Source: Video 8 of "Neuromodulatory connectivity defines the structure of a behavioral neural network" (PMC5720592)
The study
The authors genetically target neurons carrying receptors for the hormones ETH, Bursicon and CCAP, then silence, activate or image them to learn their roles in pupal ecdysis, a stereotyped series of abdominal movements inside the puparium.

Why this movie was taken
ETHRB is one of two isoforms of the ETH receptor. Left: control pupa carrying UAS-Kir2.1 without a driver. Right: ETHRB-Gal4>UAS-Kir2.1, in which an inward-rectifier potassium channel suppresses ETHRB-expressing neurons. According to the methods, silencing used two UAS-Kir2.1 copies, with tub-Gal80ts and a shift to 31°C at the wandering L3 stage. Colour stereomicroscope video with no fluorescent marker; whole pupae viewed from the ventral side through puparia cleared with halocarbon oil and water. Printed words such as "Phase III" are the authors' behaviour scores. White arrows on the right pupa are not explained in the caption. Played at 30X; no clock or scale bar is visible in the supplied frames.

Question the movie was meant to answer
Does silencing ETHRB-expressing neurons change the ecdysis movements compared with the control, and if so, which movements and when?

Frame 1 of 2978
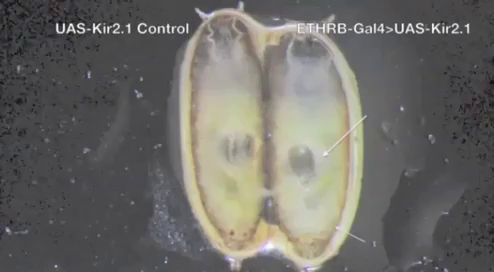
Two Drosophila prepupae lie ventral side up, each inside its puparium, the hardened larval cuticle. Pupal ecdysis frees the animal from the old cuticle and everts the head. From other work, Inka cells on the tracheae release ETH, which acts on central neurons carrying its receptor. ETHRA-expressing neurons include those making CCAP and Bursicon, and this peptide network, through downstream motor circuits, drives abdominal muscles in successive phases: pre-ecdysis contractions (Phase I), side-to-side swinging that helps drive head eversion (Phase II), then stretch-compression movements (Phase III). The ETHRB neurons are a separate target population. Kir2.1 should hold them hyperpolarised, so the test is whether the sequence starts, advances or changes form without their activity.

Both animals appear to be before ecdysis. Each has a dark, gas-filled bubble in mid-body, a feature of late prepupae that normally shifts as ecdysis begins, and neither shows an everted head. Pale paired strands near the anterior end are probably tracheal trunks or their linings, still in place. The silenced animal has therefore reached a stage similar to the control, so its development is not grossly blocked. The bubbles differ in outline, but one frame cannot show whether either abdomen is contracting.

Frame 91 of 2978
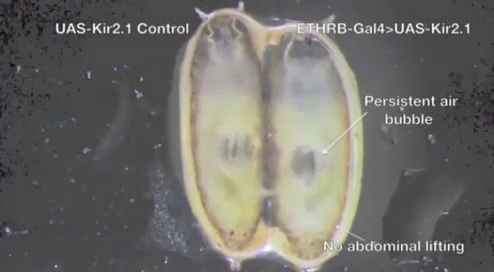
Neither animal has carried out a full ecdysis movement yet. Both stay headless prepupae with the bubble still in mid-body. The silenced animal is not completely inert: its bubble changes outline slightly, and the pale tracheal strand at its anterior end bows into a rounder arch. These small shifts probably reflect weak body-wall or internal movement, and they show no organised contraction rhythm. The control's bubble also barely changes.

The authors' labels now explain the arrows: the silenced animal is scored for a persistent air bubble and no abdominal lifting. In normal Phase I, abdominal muscle contractions lift the posterior body off the puparium and help displace the bubble. Losing both would suggest that ETHRB neurons are needed to drive that early motor programme after ETH release. At this point, however, the control also retains its bubble, so the frames do not yet separate the genotypes. The test is whether the control's bubble moves while the silenced animal's stays.

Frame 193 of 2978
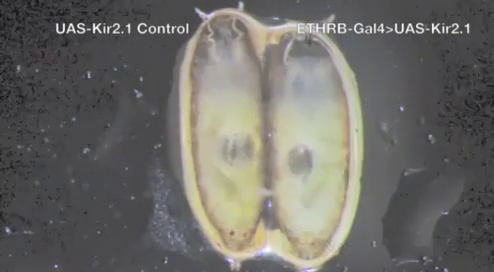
The silenced animal still makes weak movements inside its puparium, but they do not build into an ecdysis programme. Its mid-body bubble changes outline repeatedly, from elongated to rounder and back, and ends compact and round without leaving its place. The posterior body stays down against the puparium. Gas is easily deformed, so small contractions of the body wall or gut could reshape the bubble. Probably some muscle activity survives Kir2.1, while the coordinated, forceful contraction that would expel the bubble and lift the abdomen is missing.

The control is quieter: its bubble stays in mid-body with almost the same ridged outline, so it has probably not begun Phase I. The two animals may therefore be on different schedules, and the silenced animal's lack of lifting cannot yet be compared with a control in the same phase. What matters is what each does once its own sequence starts.

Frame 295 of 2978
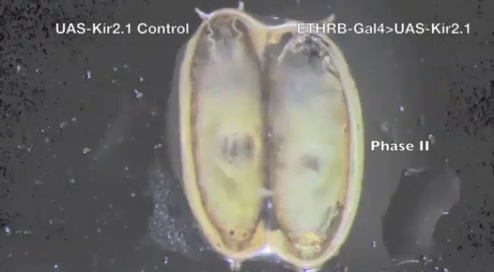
The silenced animal has now entered Phase II and, by the end of the interval, has probably everted its head. The Phase II score appears near frame 200 with no Phase I score before it. From about 230 the abdomen bends from side to side, opening gaps on one flank and then the other every 15–20 frames, as alternating left and right muscle contractions would. Pale, crumpled strands in the gaps are probably tracheal linings; in other work each swing extrudes these linings and squeezes haemolymph forward, pushing the head out (PMC8331185). Here the dark larval mouthparts come into view, and then, between about 281 and 286, the dark band behind them vanishes and a smooth, translucent dome fills the anterior end, displacing them. So abrupt a change fits head eversion, about 50 frames after the first swing.

The tail shows only a narrow bright space and no sustained retraction, so the lifting of Phase I is still absent. The bubble shrinks but remains in mid-body. The circuits for swinging and eversion can therefore probably run without normal ETHRB-neuron activity or a preceding lift. The control remains unchanged and pre-ecdysis.

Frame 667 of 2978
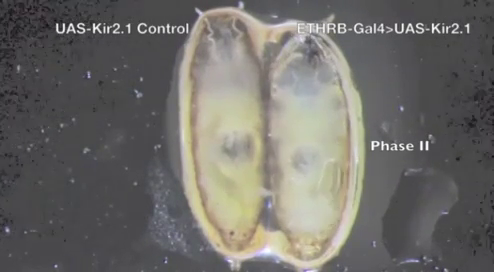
The silenced animal continues Phase II with its head probably already out, and its swings slow. Gaps open and close on alternate flanks about every 30–35 frames early in the interval, against 15–20 before the head came forward, and later the rhythm becomes less regular. In other work swings are fast at first and slow after head eversion (PMC8331185), so this circuit keeps its normal order despite Kir2.1 in ETHRB neurons.

The translucent zone at the anterior end stays in place, and pale lines come to divide it into a middle and two side chambers. These may be head contours, such as eye regions beside the mouthparts, or edges of fluid where the head touches the case. A pale, crooked line repeatedly crosses the posterior abdomen, probably a shed lining, a cuticle fold or the edge of a fluid film.

The bubble loses about a third of its contrast just after the head comes forward, then fades only slowly and stays in mid-body. Swinging and eversion together have thus reduced it without clearing it. The control keeps its bubble and shows no ecdysis movement.

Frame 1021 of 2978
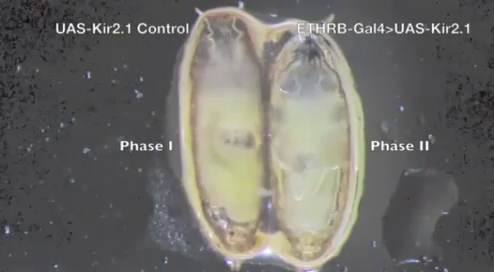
The control has now entered Phase I, giving the first direct contrast with the silenced animal. The score appears near 995, but the first large movement comes between 1016 and 1021, when the posterior body abruptly draws away from the puparium, leaving a crumpled, probably gas-containing space at the tail, while the mid-body bubble flattens and shrinks. Abdominal contraction, probably triggered by ETH acting on its central targets, would pull the tail in and squeeze gas out of the body; in other work the bubble is expelled into the puparium in this phase, with air displaced first to the posterior (PMC8331185). The lifting and bubble displacement scored as missing in the silenced animal are thus both seen here, supporting a role for ETHRB neurons in Phase I.

The silenced animal continues Phase II. Its flank gaps and the pale crooked lines on its abdomen shift between one side and both, consistent with continued swinging. The chambers of its probable everted head become sharply outlined, and late in the interval the front of the head begins to settle back from the anterior wall with each bout. A faint bubble remains in mid-body.

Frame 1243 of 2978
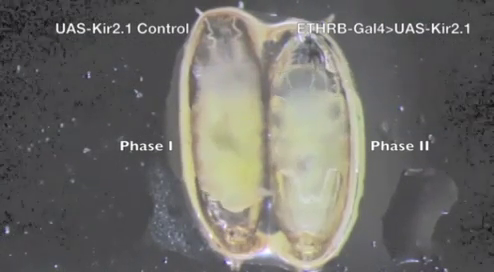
The control completes the bubble displacement that the silenced animal has not achieved. Its mid-body gas pocket is gone by about 1041, some 25 frames after the tail first retracted, leaving only a diffuse shadow, probably gut. The tail reaches its forward position by about 1036 and holds it almost still until about 1175. Then a new pattern starts: the tail edge lifts and relaxes in bouts, and gaps open along one flank, including a lasting one beside the anterior body. This fits Phase I as described elsewhere, in which sustained lifting is accompanied by rolling contractions that alternate sides, thought to draw out and fragment the old tracheae (PMC8331185). Some of the expelled gas probably fills the tail space, though its path is not visible.

The silenced animal is still scored as Phase II and keeps moving. The front of its probable everted head steps back slightly with each bout, roughly every 35–40 frames, while pale lines, tracheal linings, cuticle folds or fluid edges, flank its abdomen. A small bubble remnant persists. Losing ETHRB-neuron activity thus appears to impair Phase I displacement without abolishing later movement, although one animal per genotype cannot establish how consistent this is.

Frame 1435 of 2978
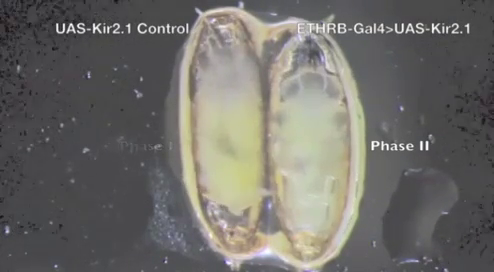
The control runs through the main part of Phase I and begins to leave it. Its abdomen keeps the retracted position on average, but the tail edge lifts and relaxes again and again, about every 15–30 frames, and late in the interval a large gap opens briefly along one flank. These bouts are probably repeated lifts and one-sided rolling contractions. At about 1391–1401 the paired tracheal strands at the front buckle into a crumpled mass as the greyish anterior tissue presses on them, and about 30 frames later the Phase I label fades. Contraction probably drives body and haemolymph forward against the old linings, a mechanical prelude to head eversion, but no head is out yet. The posterior space stays open.

The silenced animal remains in Phase II with its head probably already out. Each bout, now about every 40 frames, sets the front of the head slightly farther back, so the anterior end slowly withdraws from the case wall, and pale lines on its posterior abdomen shift. Its bubble shadow keeps fading but is still visible at the end, long after the control's gas was cleared.

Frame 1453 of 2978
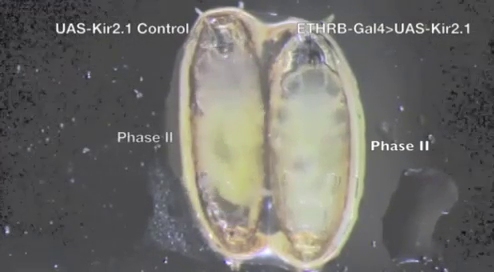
The control has switched to the Phase II motor programme, and its abdomen now swings. The tail starts near the midline, sweeps against one flank and opens a gap on the other, then crosses over so that the gap changes sides; the dark internal shadow shifts with it. This reversal suggests that longitudinal muscles on the left and right sides contract alternately. In other work, CCAP and Bursicon neurons downstream of ETH help bring on this phase. The tracheal linings ahead of the body stay crumpled as the anterior tissue presses toward them, but the head has not everted.

The silenced animal, also in Phase II, shows smaller changes: the pale line on one side of its posterior abdomen fades and its anterior front shifts slightly. The two are at different stages, however. The control is making its first swings with its head still in, whereas the silenced animal began swinging about 1,200 frames earlier and its head is probably out. The difference in vigour here therefore cannot be assigned to silencing; a missing posterior space or weaker drive could still contribute.

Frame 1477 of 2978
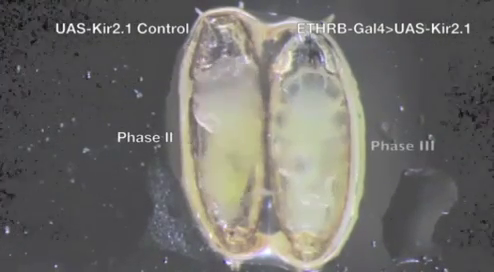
The control's Phase II swings are now strong enough to reshape the body. Its abdomen sweeps across the puparium repeatedly, reversing about every 7 frames and completing a cycle in about 15, with gaps opening, shrinking and reopening along the flanks, probably as left and right muscles contract in turn. When the gap beside the mid-body is wide, a pale curved edge stands out there, perhaps a wing or leg pad peeling away from the old cuticle. The tail also narrows and reaches back into the space opened in Phase I, while the anterior front settles slightly rearward, leaving a larger clear space ahead. The body is therefore sliding within the puparium and loosening its linings, but the head is not out.

The silenced animal is rescored from Phase II to Phase III. Its head is probably already everted, so this change follows the normal order. Only pale folds on its posterior abdomen and its anterior margin shift slightly, so stretch-compression is not yet evident, and a faint mid-body shadow, bubble remnant or gut, remains.

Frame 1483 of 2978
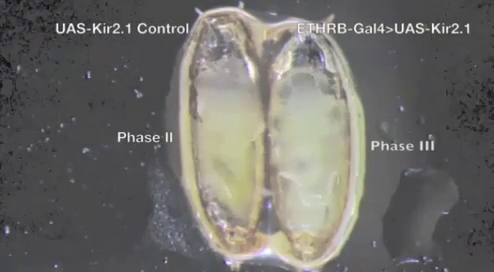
The control's Phase II motor circuit reverses the swing within this short interval. The mid-body gap on one flank closes and its pale curved edge disappears, while the tail swings across to the opposite wall and leaves crumpled lining exposed behind it. Almost at once, a similar pale edge and notch appear on the other flank, beside the mid-body. This mirror-image appearance fits a paired structure, such as wing or leg pads, or a cuticle fold exposed wherever the body bends away from the wall. Left and right longitudinal muscles probably exchange activity, shearing the old cuticle loose on each side in turn. The anterior tissue shifts slightly forward, but the head has not everted.

The silenced animal, now in labelled Phase III, moves much less: pale folds along its posterior abdomen sharpen and a narrow gap widens beside its anterior flank. Its abdomen stays wide and in place, so strong stretch-compression is still not evident.

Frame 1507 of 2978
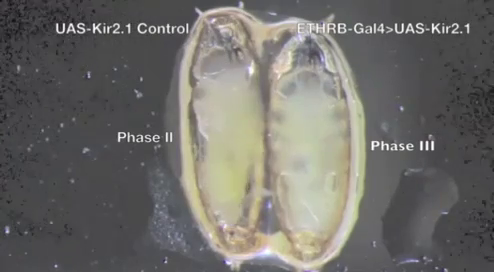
The control probably everts its head in this interval. Through about 1491 the anterior tissue is still wrinkled and crowded behind crumpled linings. By 1496–1506 a smooth, rounded, translucent dome fills the anterior end, with the dark larval mouthparts displaced in front of it, and opaque body contents move forward behind it. This comes about 50 frames after the first swing, similar to the delay in the silenced animal. In other work eversion follows the switch to swinging by about 1.2 minutes in controls (PMC4581697), and swings squeeze haemolymph forward until the head is pushed out (PMC8331185).

The swings continue around it. The pale edge beside the mid-body appears on one flank and then the other, in a cycle of about 15 frames, while the tail and posterior gaps change sides; each bend probably peels a wing or leg pad off the wall. The abdomen ends narrower and reaches farther back into the posterior space.

The silenced animal, in labelled Phase III, only rearranges its pale posterior folds: the crosswise crease disappears and an oblique line forms. Its trunk stays broad and nearly in place, so muscle activity persists but produces little displacement.

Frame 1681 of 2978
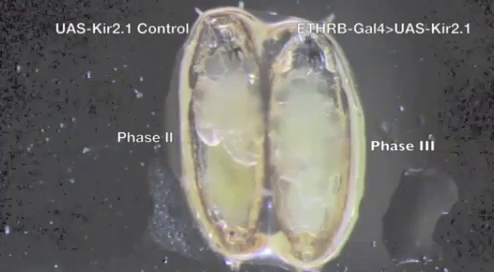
With its head probably out, the control slows its swings and its appendages come into view. The cycle lengthens from about 15 frames to about 45–50, as reported elsewhere after head eversion (PMC8331185), which suggests that eversion or its timing changes how the Phase II circuit runs. A pale, rounded flap stands out on one flank, flattens as the body bends the other way, then returns. Meanwhile a curved edge appears across the opposite half of the ventral surface, and from mid-interval both often remain visible through successive swings. The flap is probably a wing tip, and the opposite edge may be a wing, a leg, or the border of a fluid film. Pressure from haemolymph may be filling the appendages as swinging shears the lining away. Pale lines divide the translucent head into rounded chambers, as they did in the silenced animal.

The silenced animal, scored Phase III, makes small movements about every 50 frames: its posterior folds bend and straighten and its anterior front steps back a little. Weak rhythmic contraction probably continues, but no comparable new flaps appear.

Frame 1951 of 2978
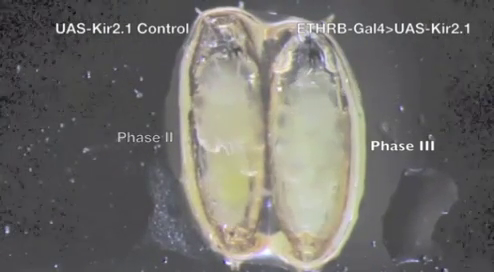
The control's Phase II programme is winding down while its appendages appear to extend. Swings still open a gap along one posterior flank, but they come singly, often 50 or more frames apart, and the label begins to fade at the end. With successive bouts the wing tip works toward the tail, by about 5% of the puparium length in this interval, farther than the head front moves back. Several short pale streaks also emerge between it and the opposite edge, as leg tips would. This stepwise progress supports haemolymph being driven into the appendages, although some of the shift is the body sliding backward. The translucent head loses its clear chambers as paler, opaque tissue spreads into it, perhaps fat body carried forward.

The silenced animal, in labelled Phase III, still makes small bouts about 50 frames apart. Its mid-body shadow fades further, its head front steps back, and the head interior becomes paler and less lobed, so its head may be filling in a similar way. No wing or leg edges are visible.

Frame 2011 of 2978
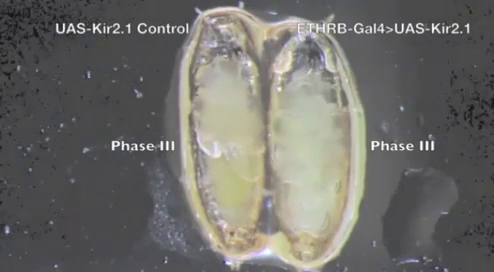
The control is rescored from Phase II to Phase III at about 1966–1976, and its abdomen stops sweeping regularly from wall to wall. The gap along one flank stays open for most of the interval, while the pale ventral edges change form. The wing tip becomes a bright, rounded lobe, and a fringe of fine pale streaks beside it favours leg tips over a simple cuticle fold; the opposite edge runs obliquely toward the tail and brightens and fades. In other work Phase III movements press haemolymph backward into the legs and wings and lengthen them (PMC8331185), and here the wing tip does move slightly farther toward the tail, although a complete stretch-compression cycle is not resolved.

The silenced animal, in the same scored phase, shifts the front of its probable everted head between smooth and notched outlines. Its abdomen stays broad, without comparable appendage edges. Weak motor activity thus remains, but appendage extension is reduced, delayed or hidden; without the gas space seen in the control, edges pressed against the wall would also be harder to see.

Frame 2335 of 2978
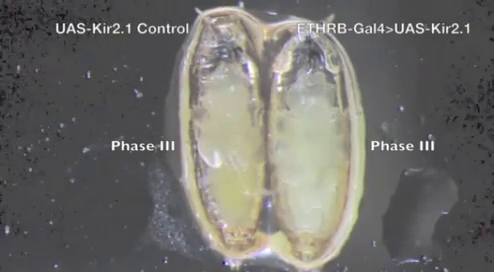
The control's Phase III activity appears to keep extending its appendages. The wing tip brightens and dims every 35–65 frames and works tailward by about another 4% of the puparium length, most of it before about 2150, while pale streaks like leg tips lie beside it. The head front withdraws from the case in two jumps, near 2030 and 2105, and the head becomes opaque. Lengthwise compression that shortens the anterior body and sends haemolymph back into wings and legs would explain both, as in other work (PMC8331185). Regular wall-to-wall swinging does not return, but one flank gap closes briefly a few times, so isolated side bends persist.

In the silenced animal the head is now easier to recognise: a rounded, greyish lobe set off from the trunk by notches on both sides and, from about 2060, by a pale crosswise line. Its front continues to settle back by small steps for a time, so compression probably occurs here too, weakly. No paired wing or leg tips are visible over its abdomen, so the contrast in visible appendages remains although both animals carry the same score.

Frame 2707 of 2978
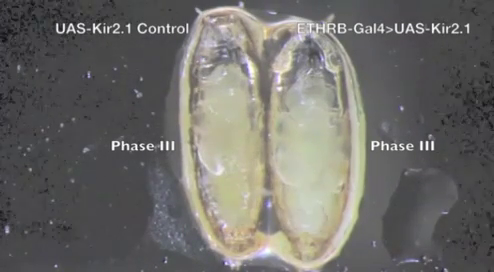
The silenced animal now shows what are probably wing tips. At about 2490 a smooth curved edge forms on one flank and a rounded edge with a small dark gap beneath it forms on the other, almost together and at matching body levels, about where the control's wing tip lies. This pairing favours wings over a passing cuticle fold, and the first edge stays to the end. Their appearance weakens my earlier statement that no such appendages lie over its abdomen. They may have extended late as weak compression pressed haemolymph into them, or they may already have been there and become visible only when a thin gap opened beneath them. The rounded head, set off by a narrow neck, stays in place.

The control's trunk holds its place in Phase III. Its wing tip brightens and dims about every 40–45 frames and creeps slightly farther toward the tail, which fits a slow, fairly regular compression rhythm, while the leg-like streaks fade. The silenced animal's bouts are weaker and less frequent.

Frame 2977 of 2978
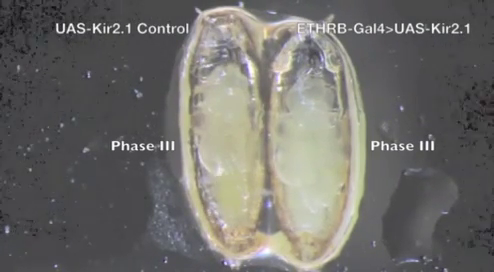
Both pupae end the movie in Phase III with their trunks in place and their heads probably out, so the sequence has reached fine movement. The control's wing tip keeps brightening and dimming, now without advancing, so appendage extension has levelled off. In the silenced animal the notch on one posterior flank deepens and fades while the curved edge opposite persists, supporting a stable pair of wing tips. Its rounded, necked head holds position.

Overall, suppressing ETHRB neurons most clearly affects the start: the control retracted its abdomen and cleared its bubble in Phase I before swinging, whereas the silenced animal entered Phase II without lifting and kept a fading bubble long afterwards. The next step was spared, since the silenced animal also swung and apparently everted its head about 50 frames after its first swing, like the control. ETHRB activity is therefore probably needed for the Phase I lift but not to engage the later circuits. Its small Phase III movements and late-appearing wing edges could reflect reduced motor drive, the missing posterior space or poorer visibility; one animal per genotype cannot separate these.

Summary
From other work, Inka cells release ETH, which acts through receptor-bearing neurons and motor circuits to drive abdominal muscles through three phases that strip old linings, evert the head and extend the appendages. No clock is visible; if played at 30 frames per second, one frame is about one real second.

The control stayed quiescent, its bubble in mid-body, until about 1016. Its tail then retracted and the bubble was gone by about 1041; lifting bouts followed from about 1175 (Phase I, scored 995–1430). Swinging began near 1446 with a cycle of about 15 frames. The head apparently everted at about 1496–1506, after which swings slowed to about 45–50 frames. Phase III was scored from about 1970, while the wing tip worked tailward until about 2600.

The silenced animal was scored Phase II from about 200 without Phase I. It swung from about 230, every 15–20 frames, and its head apparently everted at about 281–286. Its tail never held a retracted position. The bubble lost about a third of its contrast near 300, then faded slowly, leaving a faint shadow past 1500. Phase III was scored from about 1475, with weak movement and paired wing-like edges from about 2490.

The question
Largely answered for these two animals. Silencing removed the Phase I lift and rapid bubble clearance. It spared entry into Phase II, the early swing pace, the delay of about 50 frames from first swing to apparent head eversion, and the slowing afterwards. Later work agrees: silencing these neurons blocks abdominal lifting because posterior muscles lose coordinated activity, and some muscle defects persist into swings (PMC8331185). Phase III movements were smaller here, but the missing gas space could reduce them or hide them. Scored Phase II lasted about 1,260 frames, against about 520 in this control; another UAS-Kir2.1 control in the study, shown at the same nominal speed, was scored Phase II for about 3,400, so duration cannot be assigned to silencing. One animal per genotype, no Gal4-only control and sampling every five frames limit conclusions on force and consistency.

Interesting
1. Head eversion seems independent of Phase I. Both animals everted about 50 frames after the first swing, although only one had lifted, and in each the swings then slowed. I am fairly sure of the timing, unsure what slows the swings; feedback from eversion is one possibility. Test: block eversion mechanically in controls and measure swing period.

2. Bubble clearance and lifting may be separable. The silenced bubble dimmed abruptly just after eversion and then faded slowly, so pressure may expel some gas and the rest be absorbed. The other control also kept a faint bubble almost to Phase II despite a Phase I score, so persistence alone is not proof of silencing. Test: image gas by micro-CT while blocking abdominal muscle at different phases.

3. Wing edges showed in the control even before eversion, but in the silenced animal about 2,200 frames after it. Extension may be delayed, or edges may be invisible until gas or fluid separates them from the case. Confidence is low. Test: label wing and leg epidermis and measure length over time in both genotypes.

4. Whether silencing also advances the switch to Phase II is open. One model has ETHRB neurons briefly inhibiting the CCAP and Bursicon cells (PMC4581697), so losing them could bring swinging forward. With no visible start of Phase I in the silenced animal, the movie cannot tell. Test: image calcium in Inka cells and CCAP neurons together and measure the delay from ETH release to swinging.

